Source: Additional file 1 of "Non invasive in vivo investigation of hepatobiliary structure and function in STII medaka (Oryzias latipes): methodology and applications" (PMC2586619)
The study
The authors develop ways to image internal organs through the body wall of living STII medaka, a fish stock recessive for the pigments of chromatophores. They use brightfield, widefield fluorescence and confocal microscopy, mainly to study the liver and biliary system in normal fish and in fish exposed to toxicants.

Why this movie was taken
It is a general view of the living animal. It shows one STII medaka at 12 days post fertilization, left lateral view, with no toxicant exposure mentioned. The images look like transmitted brightfield; no fluorescent probe is mentioned, so colours are presumably those of the tissue. Larvae of this age were usually sedated with MS-222 and mounted under a coverslip. The caption lists liver (L), gut (Gt), otic vesicle (Ov), spleen (Sp), air/swim bladder (AB) and heart (H). One panel; the magnification is higher in the last frame than in the first. Many frames are repeats. Frame interval and scale are not given.

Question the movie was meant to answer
Which internal organs can be made out through the body wall of a living larva, and what, if anything, moves in them over time?

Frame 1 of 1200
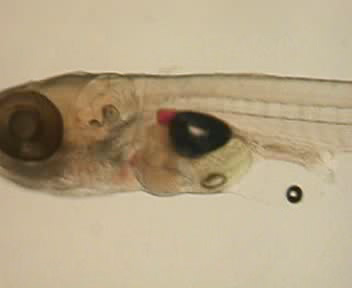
This is a living medaka larva whose body wall lets light through because STII fish lack chromatophore pigments, so the internal organs supply their own contrast. The eye stays dark, consistent with retained retinal pigment. Behind it, the otic vesicle encloses dense otoliths, the mineral masses that load sensory hair cells for balance and hearing. The swim bladder is already inflated: its gas refracts light away and looks black with a bright centre, much like the free bubble outside the body. The compact red body at its front edge is probably the spleen, coloured by haemoglobin in pooled erythrocytes.

Pink patches below the pharynx mark blood in the heart region, and the tan, rounded mass just behind is most likely liver, which receives gut blood and secretes bile. The yellow-green tissue under the swim bladder is probably gut tinted by bile, although residual yolk could contribute; the oval inclusion may be a remaining oil droplet or gut contents. The hindgut continues toward the vent beneath the segmented trunk muscle and notochord.

The larva lies straight, with no visible swelling or haemorrhage. The movie asks which organs can be recognised and which move; heartbeat, blood flow and peristalsis cannot be judged from one frame.

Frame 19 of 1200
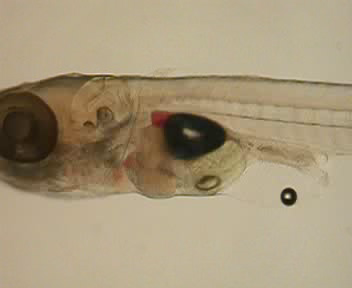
The larva stays still and its organs hold their arrangement. Eye, otoliths, swim bladder and gut shift together by nearly the same small amount as the free bubble outside the body, so the mount or camera moved rather than the fish swimming. No trunk bend appears, consistent with sedation, which in fish suppresses swimming muscle while the heart usually keeps beating.

The swim bladder keeps its size and outline, giving no sign of gas gain or loss. The oval inclusion stays fixed within the yellow-green tissue and the hindgut shows no travelling constriction, so no peristaltic transport is evident; this fits either an oil droplet or resting gut contents.

Blood in the heart region now stands out as two somewhat redder patches just ahead of the liver. Chambers refilling between beats could do this, but the change is no larger than compression could produce, so a heartbeat is not yet shown. The probable spleen remains uniformly red, as expected of a blood-rich organ.

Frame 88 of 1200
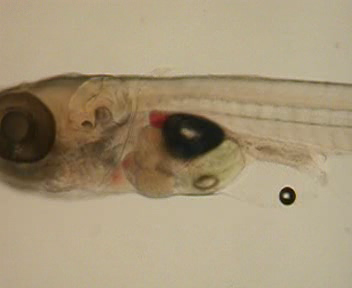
The larva stays at rest and its organs do no visible work over this interval. The trunk remains straight, and the swim bladder keeps its shape and gas volume. The oval inclusion does not travel, and no constriction passes along the hindgut. The otoliths and inclusion change slightly in outline, but a small focus shift explains that better than movement within the organs.

The clearer view shows the probable liver as tan tissue extending from the rounded ventral lobe up toward the spleen and the front of the swim bladder. Faint oblique lines in the yellow-green tissue could be mucosal folds, which slightly favours gut over yolk.

The two blood patches persist ahead of the liver. They are probably heart chambers or the venous inlet, where blood from the liver returns to the heart. Their redness varies without a clear alternating rhythm, so they locate blood but still do not demonstrate a heartbeat.

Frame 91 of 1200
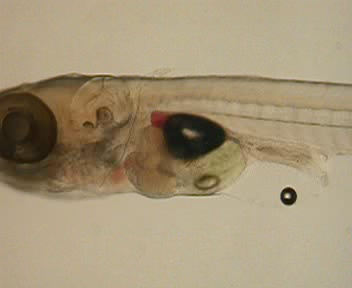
The larva stays at rest, and its digestive organs do no visible work over these few frames. The eye, swim bladder, gut and outside bubble shift together by a small, similar amount, so this is again movement of the view or mount. The swim bladder keeps its gas volume, the oval inclusion holds its place in the yellow-green tissue, and no constriction travels along the hindgut. Gut transport is therefore absent or too slow to register here.

In the heart region, the blood patch against the front of the liver looks paler, but the spleen, which does not pump, loses redness at the same moment. A refresh of the compressed image explains both, so this paling is not evidence that a chamber has emptied.

The otoliths have crisper outlines because the focus has shifted slightly; these mineral masses would not remodel this quickly.

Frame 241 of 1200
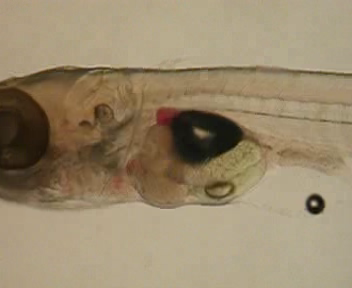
The larva's gut region appears to contain two compartments, although nothing in it is visibly moving. A granular band directly beneath the swim bladder is separated by an oblique line from a smoother, clearer yellow-green part below. The band is probably a gut loop, grainy from its folded lining or its contents, while the smooth part could be fluid-filled lumen or remaining yolk. I earlier suggested that the oblique lines were mucosal folds; at least the most distinct one now looks more like a boundary. The division was probably there all along and emerged with better image detail.

The oval inclusion keeps its place beside this boundary, and the hindgut still shows no travelling constriction. The swim bladder has not inflated: the whole fish and the outside bubble enlarge together as magnification rises.

The blood patch against the liver is redder again. Its redness and the spleen's both step when the compressed image is refreshed, so this is not evidence of refilling, and at this magnification no beat can be separated from those steps.

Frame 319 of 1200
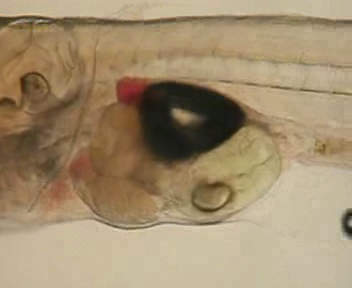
The larva's abdominal organs stay at rest as rising magnification resolves more of them. The swim bladder enlarges in proportion with the rest of the fish, so it is not inflating. The probable liver now shows a crease between its upper part and rounded ventral lobe, which may be a boundary between lobes or two tissue masses overlapping in depth.

In the yellow-green region, the granular band has lost its sharp contrast with the part below, and several irregular lines cross both. That weakens my two-compartment reading and makes folded gut wall plausible again. The inclusion looks rounder but holds its place, so refocusing explains it better than contraction of the surrounding tissue.

A yellow-brown clump has become visible in the hindgut, probably bile-stained contents. It keeps its distance behind the swim bladder, so it is not being transported. Both blood patches persist ahead of the liver, with no rhythm that would establish a heartbeat.

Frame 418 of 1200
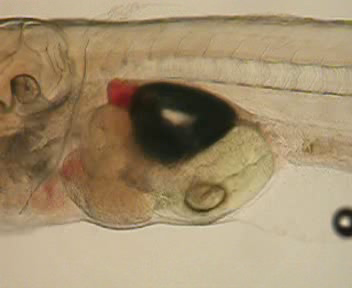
The larva's heart probably shows its beat for the first time here, while the other organs stay at rest. The front blood patch repeatedly gathers into a narrow, redder column with a paler pool around it and then broadens again, about every 8 to 9 frames. A chamber ejecting and refilling would do this. The rhythm is still weak at this magnification, and the patch against the liver shows none, although its rim is sharper, consistent with a chamber or venous inlet wall.

A focal plane deeper or shallower than before brings the oblique boundary and granular band beneath the swim bladder out again, so their fading earlier was probably optical, and a gut loop or folded wall against clearer contents stays plausible.

The inclusion keeps its place but now shows a dark streak inside. A pure oil droplet should look uniform, so this slightly favours gut contents or a fold seen end-on; yet a droplet could also act as a lens and image tissue behind it. The hindgut clump keeps its distance from the swim bladder, so no transport is evident.

In the trunk, oblique myosepta separating muscle blocks and fine cross-striations along the notochord are clearer, with no contraction visible.

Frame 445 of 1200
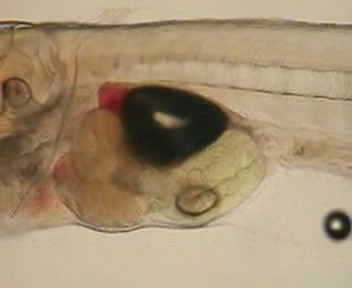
The larva's digestive organs still do no visible work, but a gradual focus change exposes another layer of the yellow-green region. Rounded outlines now emerge within the granular band, including a small ring just above the inclusion. They probably mark gut folds seen end-on, although droplets in residual yolk would also look rounded. They sharpen while the notochord striations and myosepta blur, so new structures have not formed.

The oblique boundary now seems to run into the inclusion, in line with its internal streak. The streak may therefore be that boundary seen through transparent material, so I withdraw it as evidence against an oil droplet; the inclusion's identity stays open.

The inclusion and the hindgut clump keep their distances from the swim bladder, so nothing is being transported. The probable liver's upper part and ventral lobe separate more clearly. The blood patches vary, but the view and focus shift too much in these few frames to follow the heart's beat.

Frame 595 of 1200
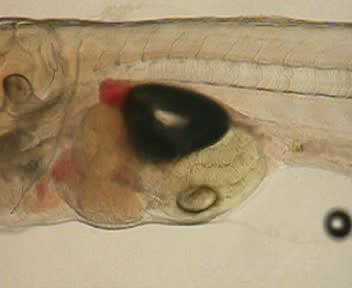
The larva's heart keeps beating while its gut stays still. The front blood patch gathers into a narrow red column above a paler pool and broadens again about every 8.5 frames, most plainly once the image sharpens in the second half of the interval. The spleen and liver do not share this rhythm, so it belongs to the heart: a chamber, probably the ventricle, ejects and refills. The frame interval is unknown, so this gives no rate per minute.

The line pattern in the yellow-green region differs from before, but depth explains this better than contraction. As the image recovers from a brief loss of focus, the old oblique boundary and the new wavy, more horizontal lines beneath the swim bladder are visible together; then the boundary fades to a short rear segment and the wavy lines sharpen without changing place. Gut folds lying at different depths would do this, and so would boundaries within yolk.

The inclusion stays put while its diagonal internal streak weakens along with the boundary, supporting my view that the streak was tissue seen through it. The hindgut clump also stays put, so no transport is evident.

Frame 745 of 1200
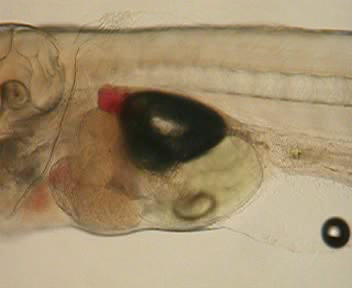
The larva's heart beats steadily. The front blood patch narrows to a compact red column and then broadens about once every 8.5 frames, so regularly that the rhythm can be followed through most of the interval except where focus is lost. Spleen, liver and gut show no such rhythm. A ventricle squeezing blood out and refilling fits best, although its wall is not resolved.

The gut region shows no convincing contraction. The wavy folds under the swim bladder hold their arrangement, then fade in place as the focus leaves them, and faint traces remain where they were. At this plane, probably nearer the surface, the yellow-green mass looks smooth and translucent inside a thin, sharp margin. A fluid-filled gut could look this way, but so could residual yolk, which keeps the question of its identity open. The inclusion and the hindgut clump stay put, while the hindgut wall becomes clearer.

The otic vesicle now shows curved partitions around its otolith, probably semicircular canal walls, and a fine-rayed fan above the back is probably pectoral fin.

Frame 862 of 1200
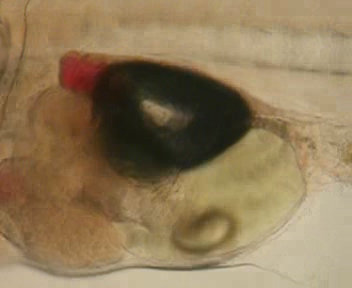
The larva's heart keeps beating until its front patch leaves the view, while the digestive organs stay at rest. Before magnification rises, the front blood patch still alternates between broad and compact every 8 to 9 frames, as before. After that it slips out of view, and the reddening and paling of the patch against the liver cannot be separated from focus and compression.

Higher magnification shows more of how the digestive organs fit together. The swim bladder, spleen and yellow-green mass enlarge by nearly the same factor, about 1.5, so the bladder gains no detectable gas. The inclusion and hindgut clump keep their relative places, and the faint folds show no travelling contraction.

The probable liver now shows a rounded upper dome next to the spleen, separated by shallow creases from the granular ventral lobe. These are probably lobes or overlapping parts of the organ. A dim red tint continues from the spleen over the bladder's front corner, so blood-rich tissue probably overlaps the bladder there.

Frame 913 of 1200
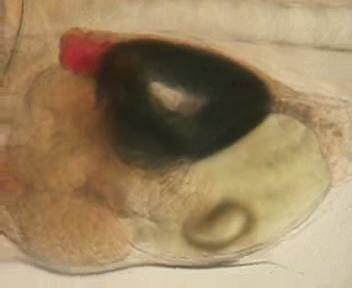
The larva's abdominal organs remain at rest. Spleen, swim bladder, yellow-green mass and inclusion grow by about the same tenth as magnification rises, so the bladder shows no gas exchange. The inclusion's C-shaped outline and the faint bands above it persist, with no contraction passing through them.

The probable liver shows the clearest gain in detail: its upper dome is lobed and its ventral lobe finely granular, with shallow creases between them. The grain may reflect packed hepatocytes, but the cells are not resolved. Behind the bladder, a narrow tan strand skirts the top of the yellow-green mass and joins the pinkish tissue behind it. It could be gut wall or mesentery, so the smooth mass may be only one compartment of the gut, or still yolk.

The blood patch against the liver slips out of view and partly returns as the view shifts. Its paler look at the edge is therefore not evidence of emptying, and the beat stays unresolved.

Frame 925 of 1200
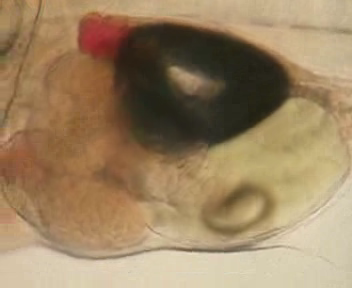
The larva's organs stay at rest, but the junction between liver and heart comes back into view as the view shifts, without a change in magnification. Spleen, swim bladder and inclusion move together by nearly the same amount, and the bladder keeps its size, so nothing is swimming, inflating or being transported. The inclusion's outline closes slightly into a ring, which a small focus change explains.

The blood patch against the liver now sits beneath a thin, arched outline, probably the wall of a heart chamber or the pericardium. Its red tint narrows toward the crease between the liver's upper dome and ventral lobe. That slightly favours the venous inlet, where blood draining from the liver enters the heart, though no vessel is resolved. The patch changes in redness as it re-enters, but it lies at the edge of the view among compression blocks, so pumping still cannot be read.

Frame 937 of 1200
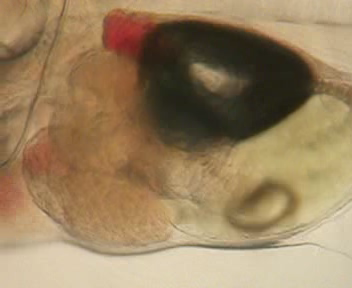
The larva's organs stay at rest. Spleen, swim bladder and inclusion shift together without changing size, so the bladder gains no detectable gas and the gut moves nothing along.

The view now takes in more tissue toward the head, clarifying the border between heart and liver. The thin arched outline continues down the front of the liver's ventral lobe to the belly wall, enclosing the rear blood patch with the liver and leaving the front patch outside. It may therefore be the liver's surface or the septum between pericardial and abdominal cavities, rather than a heart chamber wall as I suggested. The rear patch could be blood in hepatic veins or the venous inlet, although an overlapping heart chamber remains possible.

The rear patch becomes pinker and more compact just as the whole image sharpens, so this is not evidence of filling. Finely folded tissue between liver and yellow-green mass is probably gut wall, and it shows no contraction.

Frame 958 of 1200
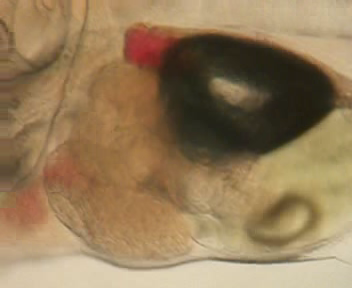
The larva's digestive organs stay at rest, while the view moves toward the head and brings in more of the heart region. Spleen, swim bladder and inclusion shift together without changing size, so no gas exchange or gut transport is evident, and the folded tissue beside the liver keeps its pattern.

The front blood patch now lies almost wholly in view, just ahead of the arched outline, with the rear patch behind it. It narrows and fills again within a few frames, as the beating chamber did earlier. In teleosts, hepatic blood crosses the septum into the sinus venosus, then the atrium and the ventricle; in STII medaka near hatching a single left hepatic vein carries it from the liver to the left duct of Cuvier [PMC2410249]. The rear patch could therefore be the venous inlet, the atrium or hepatic veins. It pales and spreads as the front one fills, which would suit blood moving forward, but one such change at the compressed edge of the view cannot settle how the two are timed.

The long dark line behind the otic vesicle is probably the gill-cover margin or the cleithrum of the shoulder girdle, with folded pharyngeal or gill tissue in front. It shows no clear breathing movement.

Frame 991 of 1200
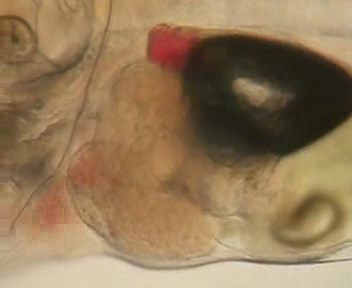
The larva's heart beats in plain view while its digestive organs rest. The front blood patch, now clear of the edge of the view, narrows to a redder column with a pale pool beside it and then broadens, again and again, at intervals of about 8 to 9 frames. That is the rhythm seen at lower magnification, so neither the zoom nor the focus produces it. A ventricle ejecting and refilling would do this, although coarse compression blocks still hide its wall. The rear patch varies too, but while the view is still shifting its timing against the front patch cannot be read.

The dark line behind the otic vesicle can now be followed downward and forward past the front patch. That course suits the cleithrum or gill-cover margin, with gill or pharyngeal tissue ahead of it. In the otic vesicle, a dense round otolith comes into view, with curved canal walls behind.

Spleen, swim bladder and inclusion shift together, so gas exchange and gut transport remain undetected.

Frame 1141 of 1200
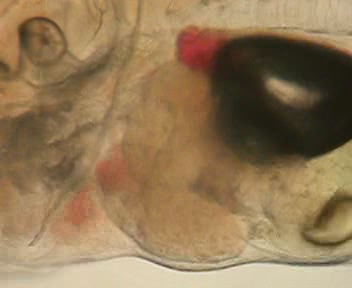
The larva's heart beats regularly, and two blood-filled compartments now take turns, while the digestive organs rest. The front patch narrows abruptly, within about 2 frames, to a small red column with a pale pool beside it, then broadens over about 6 frames, completing a cycle every 8.5 frames. The rear patch follows the same rhythm but is reddest when the front one is narrow and palest when it is broadest. Blood filling the rear compartment while the front one ejects, then passing forward, would do this, so the front patch is probably the ventricle and the rear one the atrium, or the sinus venosus that feeds it. Hepatic veins alone fit less well. Spleen and liver show no such rhythm.

The plane is now probably deeper: the midline notochord's striations sharpen while the cleithrum or gill-cover line blurs. Granular tissue reappears over the yellow-green mass, probably a gut loop lying deep to the smooth part. The inclusion gains a crisp, thick rim, but the edge of the view now cuts it, so its outline cannot be used to identify it. Its spacing from spleen and bladder holds, so no transport is evident.

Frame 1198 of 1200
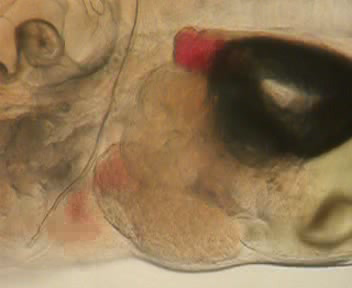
The larva's heart beats to the end of the movie, while liver, spleen, swim bladder and gut rest. The front blood patch keeps thinning abruptly to a narrow red column above a paler pool and broadening more slowly, still about every 8.5 frames, and the rear patch still reddens as the front one narrows. This repeated alternation supports an atrium, or venous inlet, feeding a ventricle. Coarse compression blocks still hide the chamber walls and valves.

The focus has probably moved back toward the near body surface: the cleithrum or gill-cover line and the liver's fine grain sharpen together, while the inclusion's rim and nearby granular gut tissue soften. The inclusion therefore probably lies deeper.

The rear patch now sits inside a thin, rounded outline continuous with the front of the liver's ventral lobe. This could be the liver surface or the septum overlapping a chamber in depth, so the outline alone does not place the blood in the liver, and hepatic veins beside the inlet remain possible.

The spleen's edge looks notched, and neither gas exchange nor gut transport is evident.

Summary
The larva's transparent body wall exposes organs linked by blood and digestion, and the heart is seen at work. In teleosts liver drainage enters the heart; the liver also sends bile to the gut; and the gas-filled bladder gives buoyancy. The front blood patch narrows to a red column and broadens again every 8.5 frames, faintly from about frame 341, clearly in frames 527–823 and again in frames 959–1198. In frames 1007–1198 it narrows abruptly, refills more slowly, and alternates with the rear patch, as a ventricle and its atrium or venous inlet would. Spleen and liver lack this rhythm. From frame 1 to 1198 the larva showed no trunk bending, consistent with sedation. Magnification rises in two steps (about frames 225–305 and 825–875); the swim bladder grows in proportion, within about 5%, so no gas change was detected. The inclusion in the yellow-green mass and the hindgut clump, seen from about frame 308, stayed in place whenever visible. Line patterns in the mass changed between frames 445 and 595, and again by 745, with focal depth rather than contraction. The spleen remained uniformly red, as expected of a blood-rich organ.

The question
The movie largely answers it. It clearly shows the swim bladder and otic vesicle with otoliths (frames 1, 241, 745), and the probable spleen. The liver is probable, best seen in frames 745, 937 and 1198. The heart is identified by its beating blood patches rather than by resolved walls (frames 597–689, 1007–1198). The hindgut is traceable in frame 745, but the yellow-green mass may be gut or yolk. The caption names gut but not yolk. For movement, the heart beats about once every 8.5 frames of the file; with the frame interval unknown, this is not a rate per minute. No peristalsis, gas exchange or trunk contraction was detected; sedation and unknown timing mean their absence is not established.

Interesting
1. The yellow-green mass is smooth, thin-walled and holds an inclusion (frames 745, 937). It could be fluid-filled gut or residual yolk with an oil droplet. STII medaka still carry yolk veins and an oil droplet in the first week after hatching and only yolk remnants in the second [PMC2410249]. A gallbladder is less likely: in medaka larvae it is described as dark green [PMC10915113]. Confidence in any one is low. A neutral-lipid dye, a fluorescent bile tracer and confocal sections would separate them, as would following the mass through fasting and feeding.

2. The rear blood patch pulses opposite to the front one (frames 1007–1198), although it lies within an outline continuous with the liver's front. It is probably the atrium or sinus venosus overlapping the liver's edge, with moderate confidence; hepatic veins may contribute. High-speed imaging of labelled erythrocytes or a myocardial reporter would show the chambers and the flow.

3. A yellow-brown clump stays in the hindgut (frames 319–745). It may be bile-stained contents, suggesting that bile has reached the gut; confidence is low to moderate. A fluorescent bile tracer and time-lapse with and without MS-222 would test its origin and whether sedation stops transport.

